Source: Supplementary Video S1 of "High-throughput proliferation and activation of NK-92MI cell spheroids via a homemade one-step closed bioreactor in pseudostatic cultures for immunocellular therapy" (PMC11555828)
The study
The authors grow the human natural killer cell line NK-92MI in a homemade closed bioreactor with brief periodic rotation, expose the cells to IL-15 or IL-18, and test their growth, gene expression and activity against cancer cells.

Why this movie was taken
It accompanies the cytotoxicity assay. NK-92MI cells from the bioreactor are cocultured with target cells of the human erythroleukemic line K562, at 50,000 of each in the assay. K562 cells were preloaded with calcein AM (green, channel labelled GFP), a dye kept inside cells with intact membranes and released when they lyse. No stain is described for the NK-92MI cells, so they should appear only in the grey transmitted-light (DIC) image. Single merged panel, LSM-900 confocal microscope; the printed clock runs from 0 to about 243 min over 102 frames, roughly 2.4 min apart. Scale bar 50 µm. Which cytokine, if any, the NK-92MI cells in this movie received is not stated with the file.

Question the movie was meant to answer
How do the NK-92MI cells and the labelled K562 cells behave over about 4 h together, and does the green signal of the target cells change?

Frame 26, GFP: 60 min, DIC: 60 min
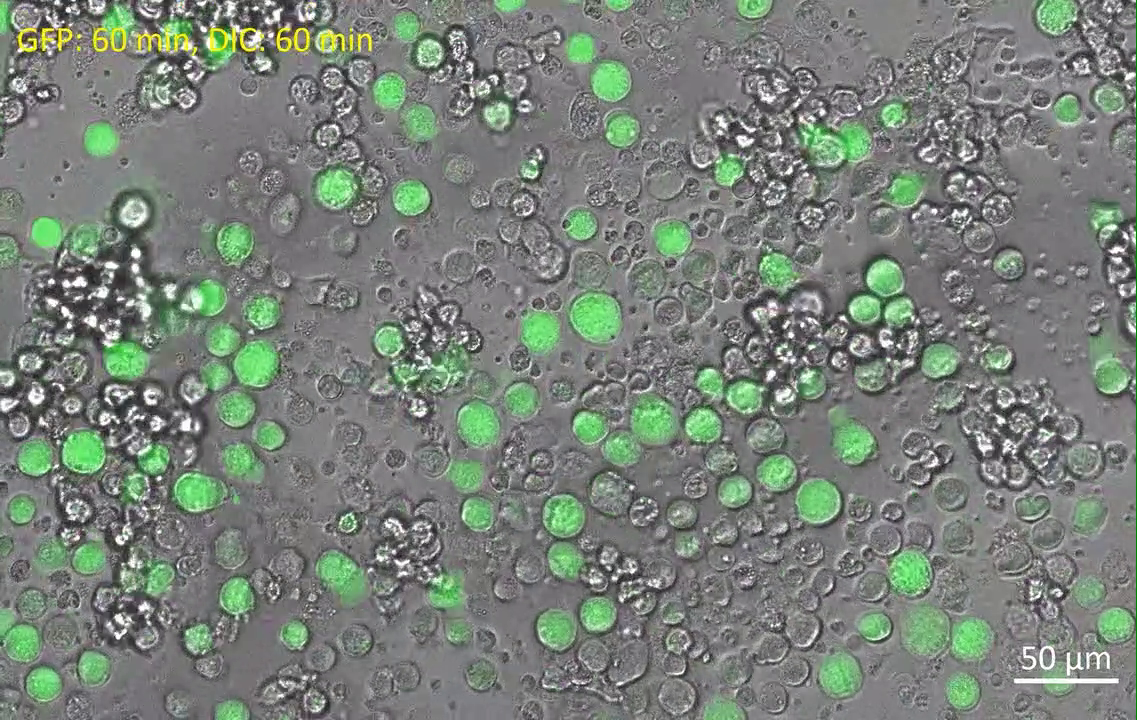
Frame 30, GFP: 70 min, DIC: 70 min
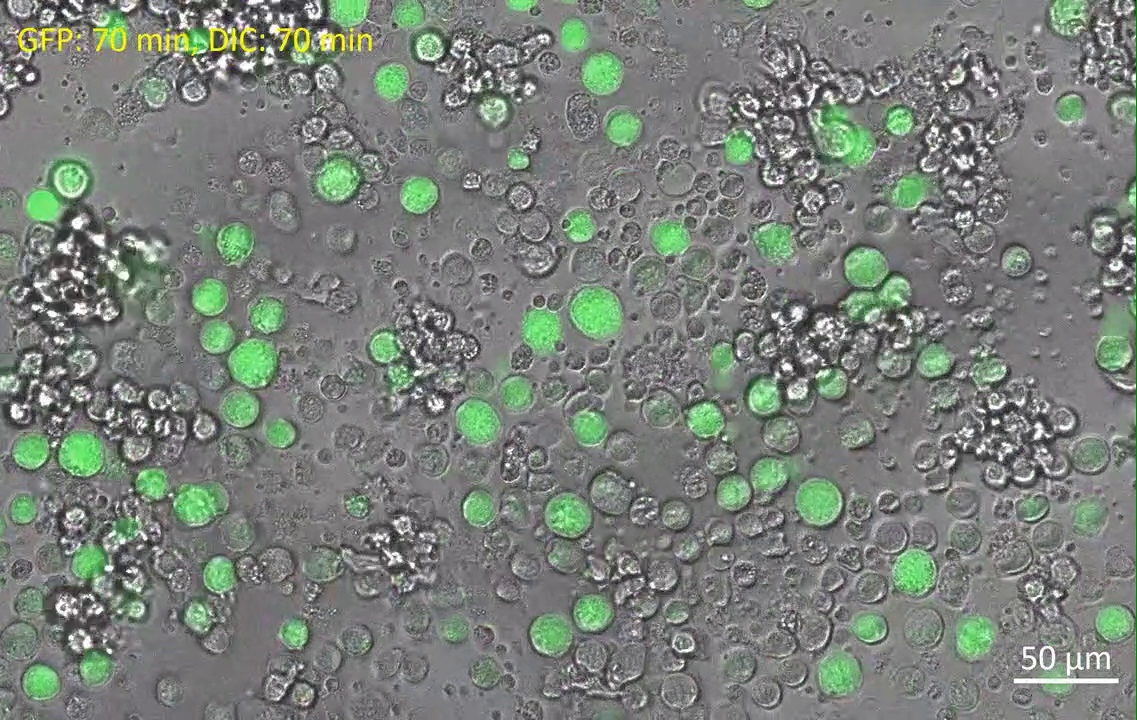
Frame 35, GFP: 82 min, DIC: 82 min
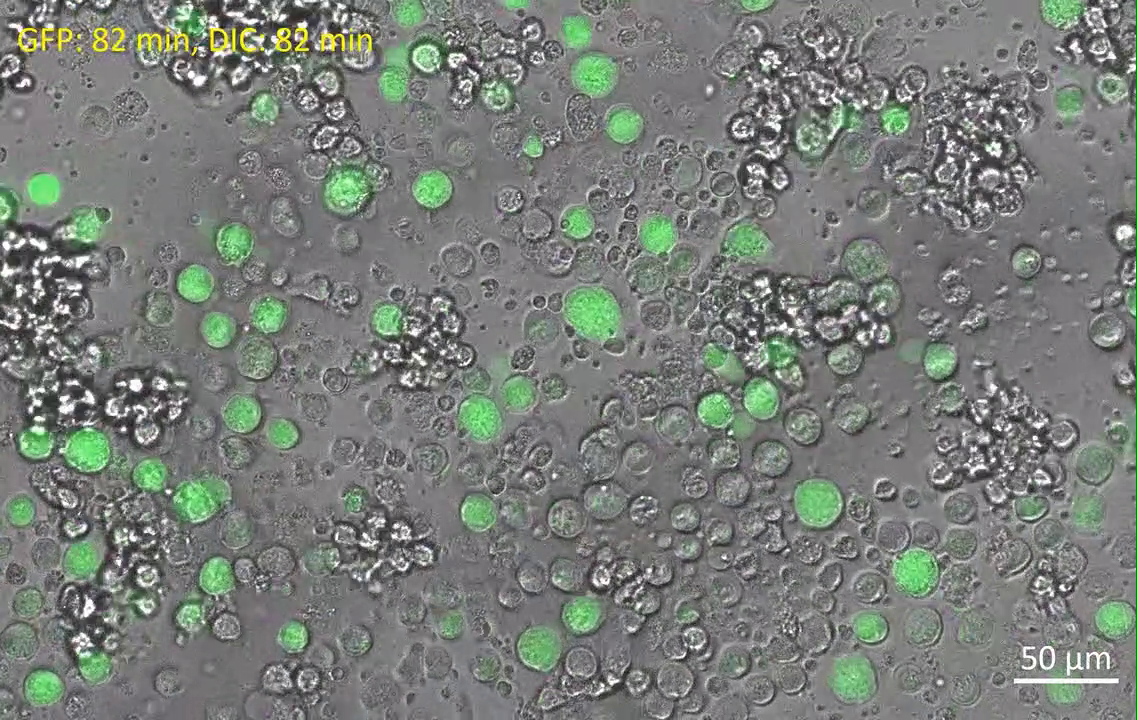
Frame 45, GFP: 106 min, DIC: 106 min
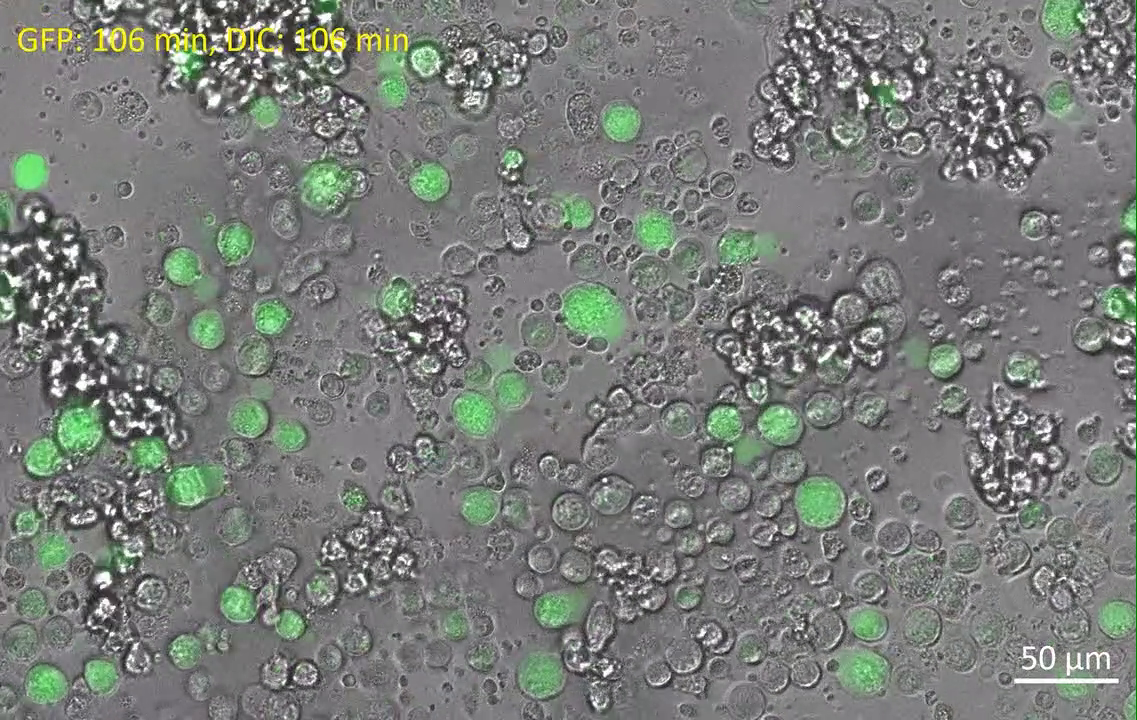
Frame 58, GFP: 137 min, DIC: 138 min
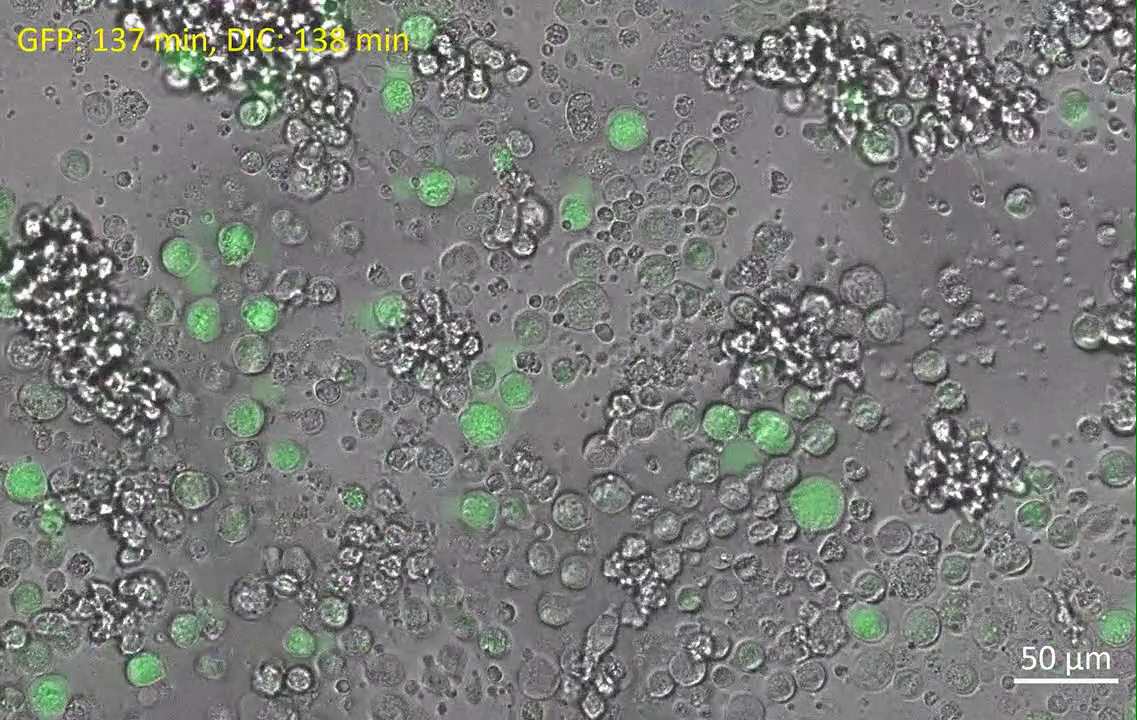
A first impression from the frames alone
A calcein-filled lobe stays sealed for about an hour, then empties with the cell body in one step. Seen: the target carries a blurred, calcein-bearing lobe from roughly 68-70 min. The lobe becomes more prominent, and body and lobe empty together between 128 and 130 min, leaving a clear blister. A second target and its lobe emptied together by 207 min. Inference: a large bleb shared the cytosol and outlasted the usual brief life of dynamic blebs (blebs that retract do so within minutes), so the cortex was damaged long before the membrane opened. This would separate injury from lysis by tens of minutes, which an endpoint calcein assay cannot show.

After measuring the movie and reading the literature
Dying leukemia cells balloon before they leak
In one film of natural killer cells mixed with dye-loaded leukemia cells, nine leukemia cells that we measured each carried a dye-filled bubble for about ten to ninety minutes, and in eight of the nine the cell and its bubble lost their dye in the same 2.4-minute step.

What could not be tested comes first. There is no target-only movie, membrane dye, z-stack or death marker, so the cause of the bubbles is unknown.

A cell's skin is held to its inner skeleton. Where that hold fails, pressure pushes out a bleb, which in healthy cells usually retracts quickly. The first reader saw a calcein-filled target with a lobe that lasted about an hour before both emptied together.

That event is real. The large target below the left clump bulges from about frames 18-22 and shows green in the bulge from about frames 24-27, earlier than reported. Between 128 and 130 min the body falls from 79 to 16 and the lobe from 49 to 2, leaving a clear blister. The reader's second target, most likely the cell at (573,197), carries a lobe for about 85 min and ends between 205 and 207 min, though its body dimmed one frame earlier.

I measured nine lobed targets, chosen by eye. In eight, body and lobe emptied in the same step; in the ninth, whose lobe was weak, the lobe went first. Before loss the opposite side of each body was dark, and other targets kept a median 97-100% of their signal. Glow, focus and coincidence are therefore poor explanations, and lobe and body very probably share one cytosol.

Other observations limit this. One lobe-like disc never emptied with a parent cell, another lobed cell was still green when last viewed, and many targets emptied with no visible lobe. A lobe is neither required nor shown to doom a cell.

"Damaged cortex" is inference. NK causation is open too: several lobed cells had no obvious NK clump attached at loss, and green area falls from 18% to 0.7% of the field against about 31% killing in the plate assay. Bleaching explains part of that gap, but light or dye damage remains a serious rival.

The paper shows four stills and endpoint release and describes a gradual decrease; it does not mention lobes. The nearest work I opened already shows large blebs before NK-driven necrotic rupture in MCF7. An earlier calcein study linked blebs to slow leak and bursting to no blebs. What is left is a modest new case: lasting, calcein-filled blebs with abrupt joint loss in nine K562 cells of one movie. The deciding test is labelled K562 cells alone at the same light dose, with a membrane dye and an impermeant DNA dye.

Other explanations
1. Light or dye damage (10 µM calcein AM, a frame every 2.4 min), crowding or medium stress; about 40%, possibly together with NK injury. For: thresholded green area falls from 18% to 0.7% of the field (21% to 1.5% at another threshold), against about 31% killing in the plate assay with IL-18 (read off the graph); c, e and i had no obvious NK clump attached at loss; several onsets cluster at frames 24-42. Against: bleaching lowers the thresholded area, it is one field, the plate value subtracts spontaneous release, and e and i had an NK clump nearby earlier. No target-only control, so not testable.
2. Second cell at another height; about 5% for the main cell, higher for the disc. Joint loss in 8 of 9, the shared rim and the blister speak against it.
3. Focus change; about 2%. Other targets and sharpness are unchanged.
4. Glow from the body or leaked dye; about 3%. The mirror point is dark and the lobe outlasts an hour.
5. Protrusion pulled by an NK cell; about 5%. The main lobe points away from the NK clump.

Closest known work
Nearest opened, PMC8323222: primary NK cells kill MCF7 by granzyme-induced necroptosis; a large bleb precedes necrotic rupture, with abrupt reporter loss after extensive blebbing. Same: large bleb, then rupture. Different: epithelial targets, bleb at the synapse, PI entry within minutes of actin loss; here calcein stays for about 12-85 min.
PMC2980494 (opened): NK killing of calcein-loaded 293T; slow leakers often bleb, abrupt leakers swell and burst without blebs. Different: here 9 lobed K562 cells lost dye abruptly.
PMC3464457 (opened): blebbing is a usual sign of NK-killed targets.
PMC4820656 (opened): microchip NK assay; passages read did not mention blebs.
PMC3513597 and PMC4632591 (abstracts only): oncosis produces blebbing and rupture; ordinary blebs expand and retract.
Left as new: duration and abrupt joint loss in K562 with NK-92MI, in one movie.

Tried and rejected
Focus jump, drift or splice at frame 55: rejected. Body glow as the source of the lobe: rejected, weakly for j. The disc as j's lobe: rejected, since it stays after j empties; the fixed ROI there falls to about 5 by frame 84, although another ROI pass read 20-36 drifting (a check printed body and lobe points in a different order), so its intensity is not relied on. No percentage of lobed targets is given because the automatic loss list includes tracking failures. Dimming of the main body before loss (about 110 to 80) is not read as leak, since other persisting targets dim too. Lobe areas at frames 8-11, 28 and 48 were contaminated by neighbours. Two last literature searches, on death-mode reporters and light-induced blebbing, could not run, so the literature check is incomplete.

